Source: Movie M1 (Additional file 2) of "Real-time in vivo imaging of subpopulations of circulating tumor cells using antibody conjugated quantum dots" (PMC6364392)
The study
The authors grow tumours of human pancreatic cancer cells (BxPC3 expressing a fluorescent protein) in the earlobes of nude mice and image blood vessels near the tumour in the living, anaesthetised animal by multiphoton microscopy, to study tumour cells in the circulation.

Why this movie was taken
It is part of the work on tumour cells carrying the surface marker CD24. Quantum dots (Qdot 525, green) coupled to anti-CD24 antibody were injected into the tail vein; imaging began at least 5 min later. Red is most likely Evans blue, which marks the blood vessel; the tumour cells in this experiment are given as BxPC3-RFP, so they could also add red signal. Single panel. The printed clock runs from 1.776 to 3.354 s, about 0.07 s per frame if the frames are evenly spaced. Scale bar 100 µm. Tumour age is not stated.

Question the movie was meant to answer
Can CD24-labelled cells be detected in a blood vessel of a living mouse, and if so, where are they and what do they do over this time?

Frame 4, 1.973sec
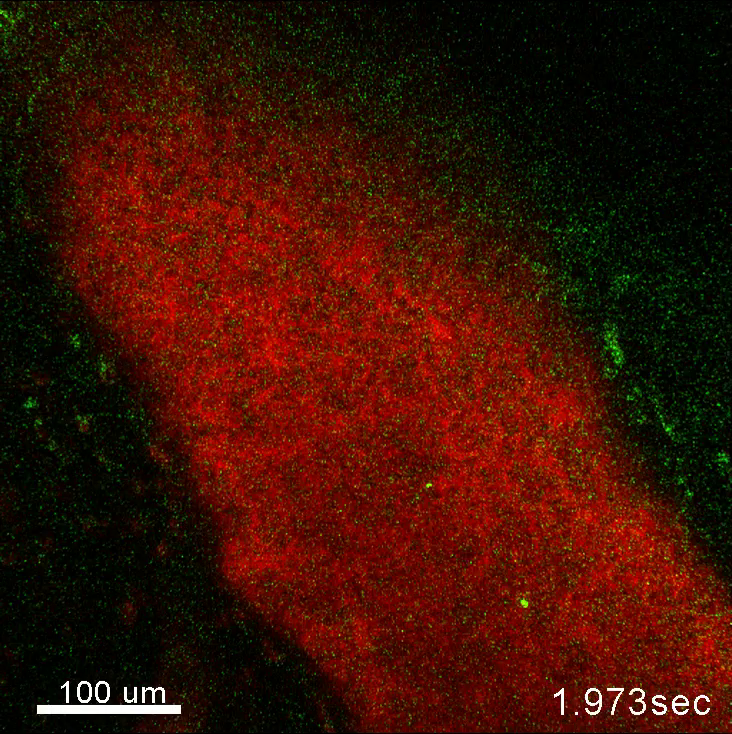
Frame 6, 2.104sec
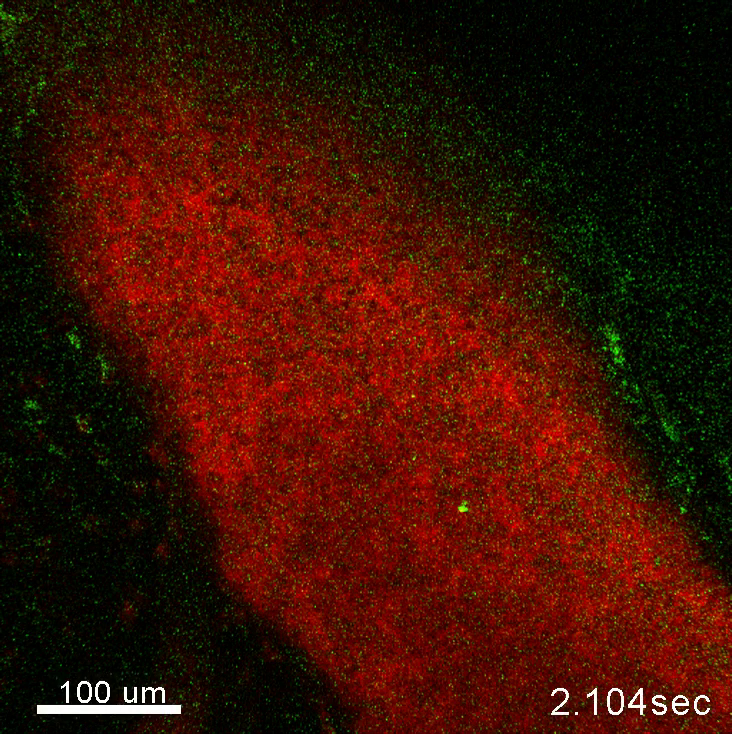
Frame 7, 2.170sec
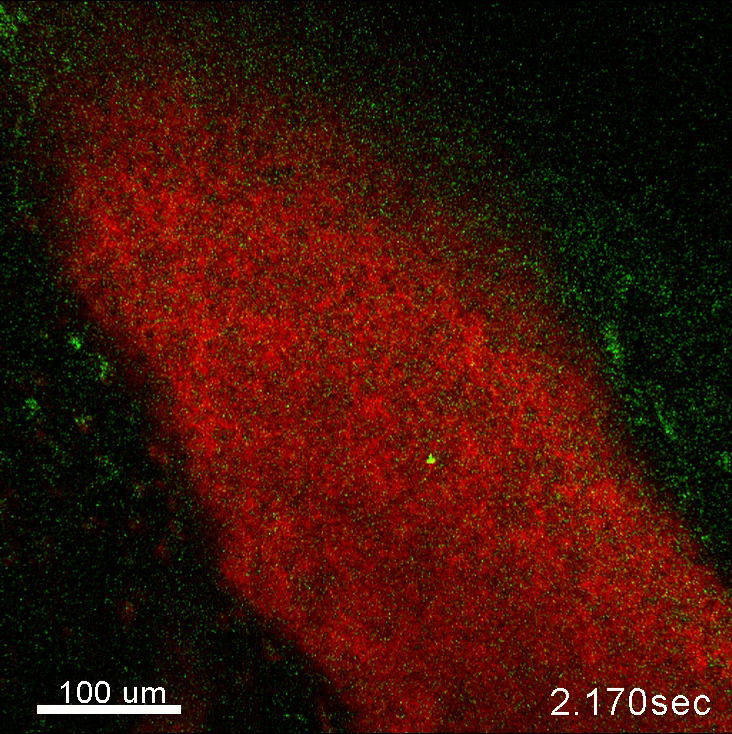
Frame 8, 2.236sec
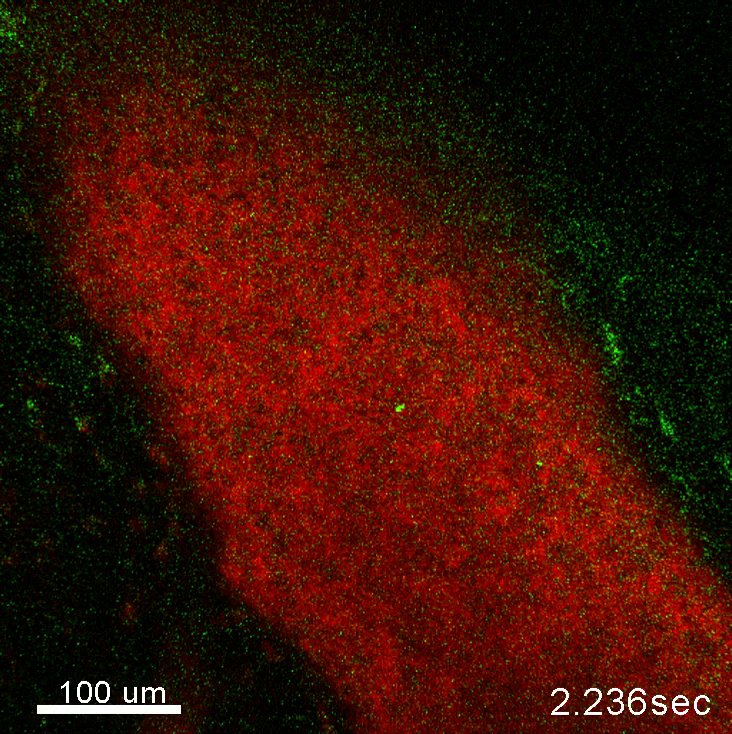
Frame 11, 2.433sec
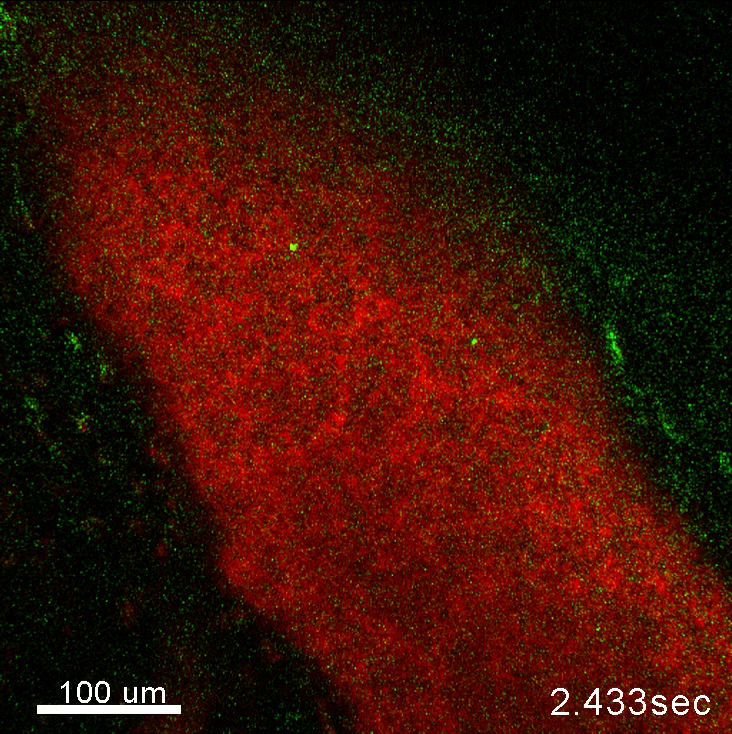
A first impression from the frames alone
The brightest CD24 candidate gradually speeds up along its path while its slower neighbour does not. The notes call this particle steady, but its displacement per true image step rises almost monotonically. By my readings from the sheets it is about 39, 40, 41, 44, 45, 46 and 46 µm, counting the steps into frames 6 and 11 as double. That is roughly an 15-20% gain over about 0.6 s. The fainter particle stays near 30-35 µm per step over the second half of this period with no upward trend, so a shared pulse in flow is a poor explanation. The bright particle also becomes smaller and more compact. It may be drifting into a faster layer, by inward migration or along a streamline that changes depth. Local narrowing of the vessel could also speed midstream flow while the slow particle moves into a more retarded layer. Position error of about 1-2 µm per reading makes single steps weak, but the ordered trend is harder to dismiss.

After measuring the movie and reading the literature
One glowing particle speeds up in a vein
The brightest quantum-dot particle in this vessel really does speed up by about a fifth as it crosses the field, but it is one particle seen in one focal plane, and the likeliest cause is ordinary flow in a vessel cut at a slant.

First, the limits: no depth or cross-section was recorded, so why the particle speeds up is untested. This is one particle in one vessel.

What is seen is sound. With sub-pixel centroids and the repeated images identified (frames 5, 9, 13, 18, 21), the bright particle's true step rises in strict order from 56.6 to 67.7 px, about 39 to 47 µm. Constant acceleration fits to 0.55 px, constant speed misses by 6.5 px. The spot does not shrink progressively.

The control argument is weak. In shared frames 8-14 the faint neighbour gains about 8% and the bright particle about 9%; the faint one slows only later. Of six multi-step tracks, one shows a long ordered rise. Two short ones, E and F, also rise, in frames 20-25; D is flat and C falls slightly. Mid-vessel texture gains about 6% in the bright particle's period, while lower-vessel texture does not. Part of the gain may therefore be shared flow change.

The informative test is texture along the particle's path. Red-cell shadows move about 80 px per image at its start and about 46 at its end, opposite to the particle. The estimator recovered synthetic motion at 46-80 px to within 1 px, but it reports the dominant layer: a weaker 63 px peak also exists at the end, and a wider window gave about 55. Fixed structure is nearly absent from the first part of the path (correlation 0.05-0.28) and strong in the last (0.62-0.87), so the plane there seems to include a wall. The particle appears abruptly in frame 4 and is lost after 14. I infer a slanted vessel and a path moving to a faster layer, about 55%. Real narrowing (22%) and shared flow change (15%) stay open; migration across streamlines has no evidence of its own. RBC velocimetry can under-read tracers, so the size of the mismatch should not be pressed.

Neither measured other movie repeats a sustained rise. M2a gave one usable track, without order; in M3 an object speeds up and then slows, partly with a neighbour.

The paper reports mean speeds only; Figs 4-7, S1 and S6 plot no speed along a track. Layer-dependent speed in mouse ear and muscle vessels is known. What remains is a modest caution: in this movie a single-plane speed changed by a fifth along one track, and nothing shows that tumour-cell biology caused it.

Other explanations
1. Real streamwise acceleration by narrowing (22%). For: apparent width falls from about 250 to 167 µm; F and E also quicken. Against: D is flat; in-plane texture slows; the apparent narrowing may be the slanted cut.
2. Shared change of flow in time (15%). For: both particles gain 8-9% in frames 8-14; mid-vessel texture 70.7, 72.1, 74.4, 75.1, 74.8 (+6%); F and E both rise in frames 20-25; M3 shows a partly shared slowing. Against: too small for +20%; lower-vessel texture 77.9, 75.2, 73.8, 68.7, 77.5.
3. Migration across streamlines (6%). Not separable from a slanted streamline in one plane; no evidence specific to it.
4. Repeated images, scan order or centroid error (2%). Tested and rejected.

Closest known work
Nearest: PMC4059650 (opened, passages), line-scan velocities in mouse ear and cremaster, with beads slow near the wall and faster centrally. Same: speed depends on layer. Left as new: one particle gaining 20% along one track, cause unproved.
PMC3447936 (opened, passages): RBC velocimetry can under-read tracers by up to 50% because near-wall and in-focus planes add; same type of mismatch, in chick embryo.
PMC9191662 (opened, passages): two-photon profiles; venules pulse under anaesthesia; supports rival 2.
PMC6364392 (opened): source, mean CTC speeds only.
PMC2740820 (search opening only, not opened): white-cell margination in channels.
Eight searches showed no report of an accelerating CTC track; absence is not proved.

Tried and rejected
Repeated-image timing, scan order and centroid noise as the cause: rejected. Faint particle as a clean control: rejected. Compaction: no order. Plasma texture quickening by the same fraction: not seen, it falls. Per-pair local texture: bright-time pairs gave 82.5, 85.5, 81.5, 25.5, 53.5 px; the 25.5 is unreliable, so it was not used alone. Bright-time ensemble at the fifth path point also gave an unreliable 23.5, which may be noise or a slow layer. Widths at frames 6-7 were spoiled by spots outside the lumen. Correction to my first draft: I counted 3 tracked movies (2 is right) and misstated the number of searches; track E was omitted.

